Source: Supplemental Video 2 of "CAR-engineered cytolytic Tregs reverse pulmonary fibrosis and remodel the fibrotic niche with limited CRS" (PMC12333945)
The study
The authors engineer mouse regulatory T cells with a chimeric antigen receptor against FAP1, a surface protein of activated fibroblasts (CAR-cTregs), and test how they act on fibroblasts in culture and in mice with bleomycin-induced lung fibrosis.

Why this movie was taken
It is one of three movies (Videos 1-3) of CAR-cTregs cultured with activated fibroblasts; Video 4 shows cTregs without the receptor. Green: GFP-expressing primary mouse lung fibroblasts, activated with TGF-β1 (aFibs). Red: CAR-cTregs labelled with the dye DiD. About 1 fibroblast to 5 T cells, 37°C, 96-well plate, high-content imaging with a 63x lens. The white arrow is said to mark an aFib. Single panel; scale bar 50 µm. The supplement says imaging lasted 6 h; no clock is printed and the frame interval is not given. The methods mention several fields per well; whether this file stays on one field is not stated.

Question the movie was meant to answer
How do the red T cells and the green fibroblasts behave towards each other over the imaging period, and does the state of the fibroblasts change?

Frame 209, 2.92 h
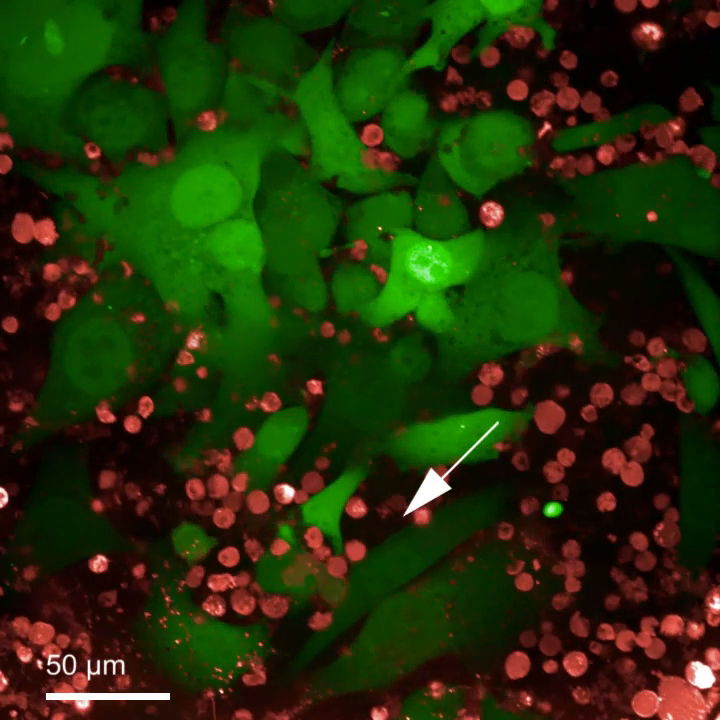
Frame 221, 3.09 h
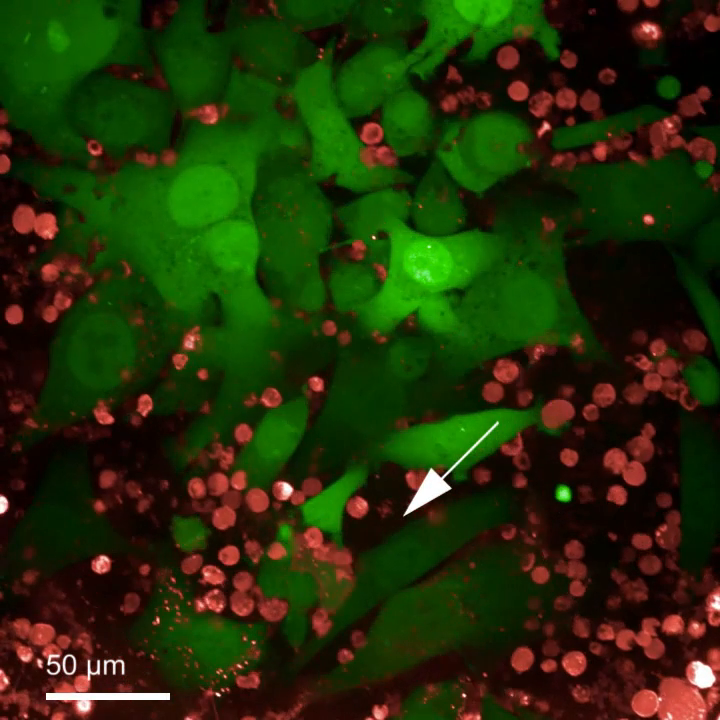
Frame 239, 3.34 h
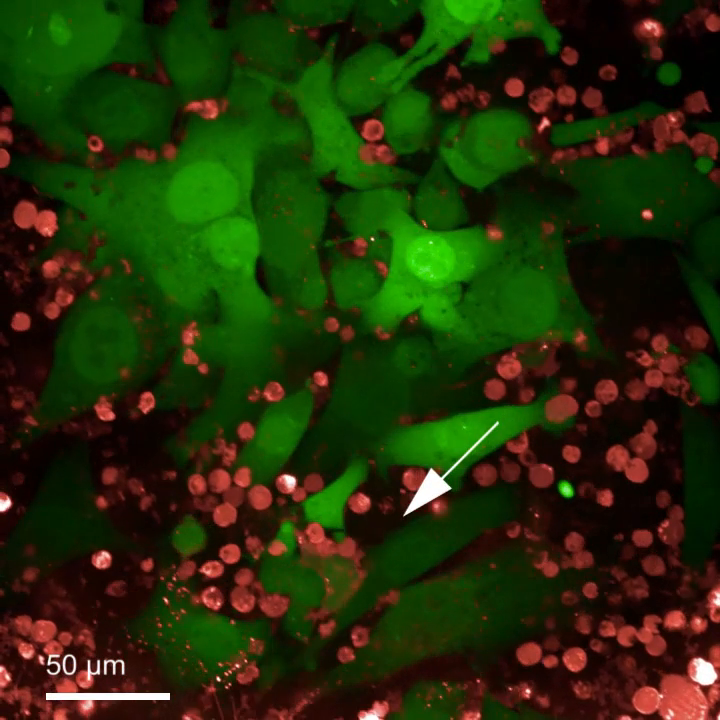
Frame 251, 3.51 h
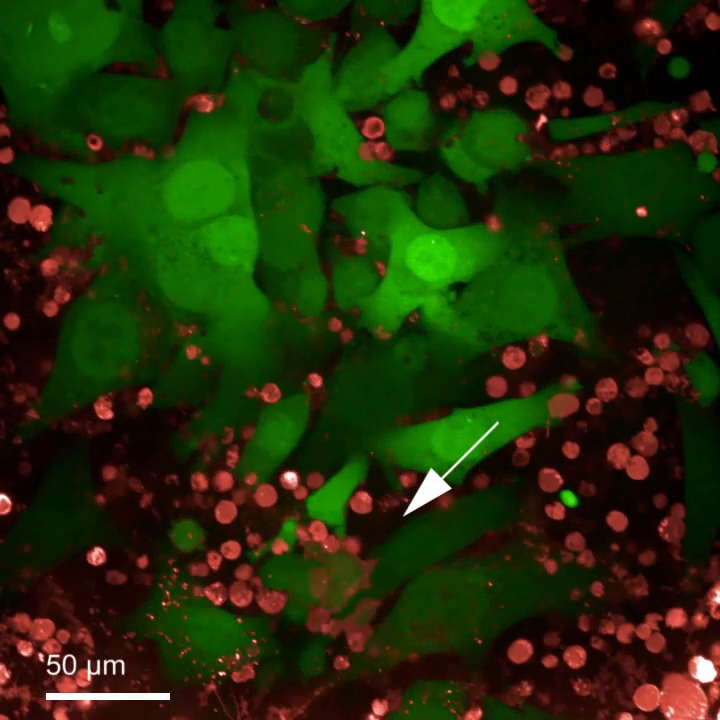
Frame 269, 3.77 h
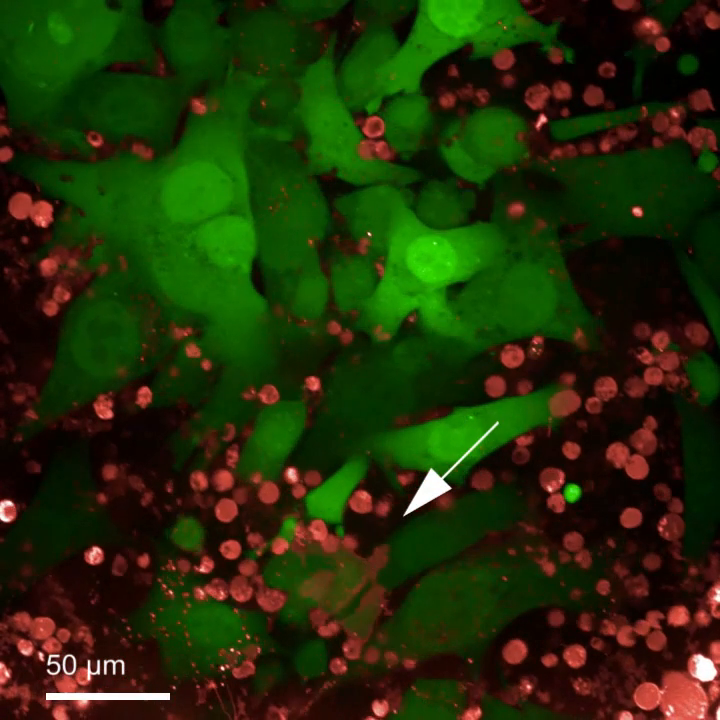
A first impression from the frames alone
Round Tregs at one site give way to a smooth, dye-diluted DiD sheet on a GFP-positive cell within about an hour. Seen: at 2.74 h several discrete round Tregs lie on this cell's edge. By 2.91 h there are smooth pale patches, by 3.1-3.3 h a lobed granular mass, and by 3.5-4.1 h a continuous sheet of about 1,000 µm² that is dimmer than round Tregs. Fewer round Tregs remain over the cell itself, although several still line its rim. Inference: T-cell membrane may be passed in bulk to a fibroblast surface by fusion, extensive trogocytosis or uptake with recycling. Geometry: a 9 µm sphere has roughly 250 µm² of surface, so one unfolded Treg could not cover both faces of such a sheet at full dye density. Several donors, diluted dye or membrane reserves would be needed. A smooth sheet is not the usual look of phagocytosed debris, which is punctate. The summary found similar large patches in all three CAR movies but not in the receptor-free one, which makes a CAR-dependent process plausible but unproven. A flattened DiD-labelled cell over a fibroblast, or a focal shift, remains possible.

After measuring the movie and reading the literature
A fibroblast coated in T-cell dye spreads out
In the one event studied, the red sheet is most likely the dye-stained surface of a green fibroblast spreading into the imaged plane rather than T cells turning into a sheet; one such cell was also seen in the movie without the receptor.

Limits first: this is one event, in one plane, with no z-stack, identity stain, death marker or dyed-supernatant control. What the layer is, and how it was stained, cannot be settled here.

A smooth red layer, about half as bright as a round T cell, does appear at about 2.5-2.8 h beside the arrowed fibroblast, and it stays. It is not a splice, focus jump or colour bleed.

The story told about it is not supported. If round Tregs unfolded or fused into a sheet, round cells or their dye should fall, and dye should thin as it spreads. Round-cell peaks were 6-11 before and 6-13 during; round-cell dye did not fall, while sheet-level dye rose several-fold. A fixed point in the layer did not dim. Area and summed GFP rose together from 308 to 1560 um2 and from 70 to 244. Frame by frame, a separate green lobe with a red surface appears beneath the Tregs, then flattens and ruffles. My reading is a fibroblast already stained, spreading into the plane (about 60%).

Against it: mean GFP under the red falls 30% while the field falls 10%; the expected green-core, red-rim contrast is absent from this movie's mask; the steady mask mean is partly a threshold effect; donors above the plane would be missed. A labelled leukocyte lying over a fibroblast is the main rival.

One clear red-surfaced GFP-positive cell was seen in each of 4 of 4 movies. In Video 3, after the cell is in plane, dye rises from 69 to 124 at steady area while GFP halves, with a round Treg in place. That cell may be failing, as the authors' apoptosis label suggests, or thinning.

Video 4, without the receptor, was called clean by the first reader. It holds one such cell, cut by the left edge, from about frame 196. With 1 of 1 receptor-free fields positive, strict CAR dependence is contradicted; a difference in frequency remains untested.

The passages read report approach and apoptosis, not dye transfer; only Figure 3 was viewed. Transfer of dye and membrane from CAR-T cells to adherent targets is published (PMC10749292), as is DiD from T cells to cancer cells (PMC11967428), and dye transfer is a known fault (PMC10353338). What is left is a modest new case in fibroblasts, and a caution: redness alone does not show CAR-driven killing.

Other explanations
1. Local bulk transfer by fusion or mass trogocytosis from Tregs at the site: about 12%. For: Tregs touch the lobe when it appears; Video 3 shows in-view gain. Against: no Treg or dye loss, no dilution. Off-plane donors not excluded.
2. DiD-labelled flat leukocyte over green fibroblasts: about 18%. For: ruffling, GFP-poor rim, splenocyte origin of the T cells, core and rim GFP equal in this movie's mask (26 vs 27). Against: a distinct GFP lobe with red surface from first appearance; Video 4 core F 28, rim 10, background 3.
3. Dying, leaky fibroblast taking up dye (the authors' apoptosis label): about 8% here, more in Video 3. For: GFP density falls 30% here vs 10% in the field; in Video 3 it falls 16 to 8 vs 32 to 31; a Video 1 point probe falls 51 to 25 by 2.25 h. Against: this cell spreads and ruffles for over 2 h; thinning also lowers GFP.
4. Colour bleed or field-wide focus shift: about 2%.

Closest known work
Nearest: PMC10749292 (opened in part): dye-labelled CAR-T cells pass membrane dye and CAR to adherent tumour cells, with live imaging; more dye with CAR-T than T cells. Same direction and assay type; differs in tumour targets, conventional CAR-T and partial staining. Left as new: only that a fibroblast co-cultured with Tregs carries smooth whole-surface dye, also seen once without a receptor.
PMC11967428 (opened in part): breast cancer cells take CD45 and DiD membrane from T cells at 1:5, contact-dependent; label lies in internal spheres.
PMC10353338 (opened in part): DiI transfers to unlabelled cells and marks dead cells.
PMC8699393 (opened in part): DiD passes from fibroblasts to SAOS-2; opposite direction, punctate.
Seven title-and-abstract searches found no T cell to fibroblast case; that is a thin basis for absence.

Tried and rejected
Treg-loss accounting (no loss; open single-plane window). Dilution (none at the fixed point; mask mean is threshold-limited). A first, stricter sheet detector fragmented the patch and gave irregular areas, 48-140 um2 at 2.8-3.4 h and up to 403 late, so a looser mask was used. Splices (filler frames only). Focus. CAR dependence: Video 4 contains one case; the automatic patch detector also flagged false patches at time 0, so that cell was confirmed by eye. A second Video 4 patch under the scale bar was left out as ambiguous. Point probes in Videos 1 and 3 are affected by cell movement. Late Video 4 mask values were cut off in the output. Core-rim GFP contrast, expected for a green cell with a thin red rim, was present in Videos 3 and 4 but absent in this movie (26 vs 27) and Video 1 (11 vs 11).

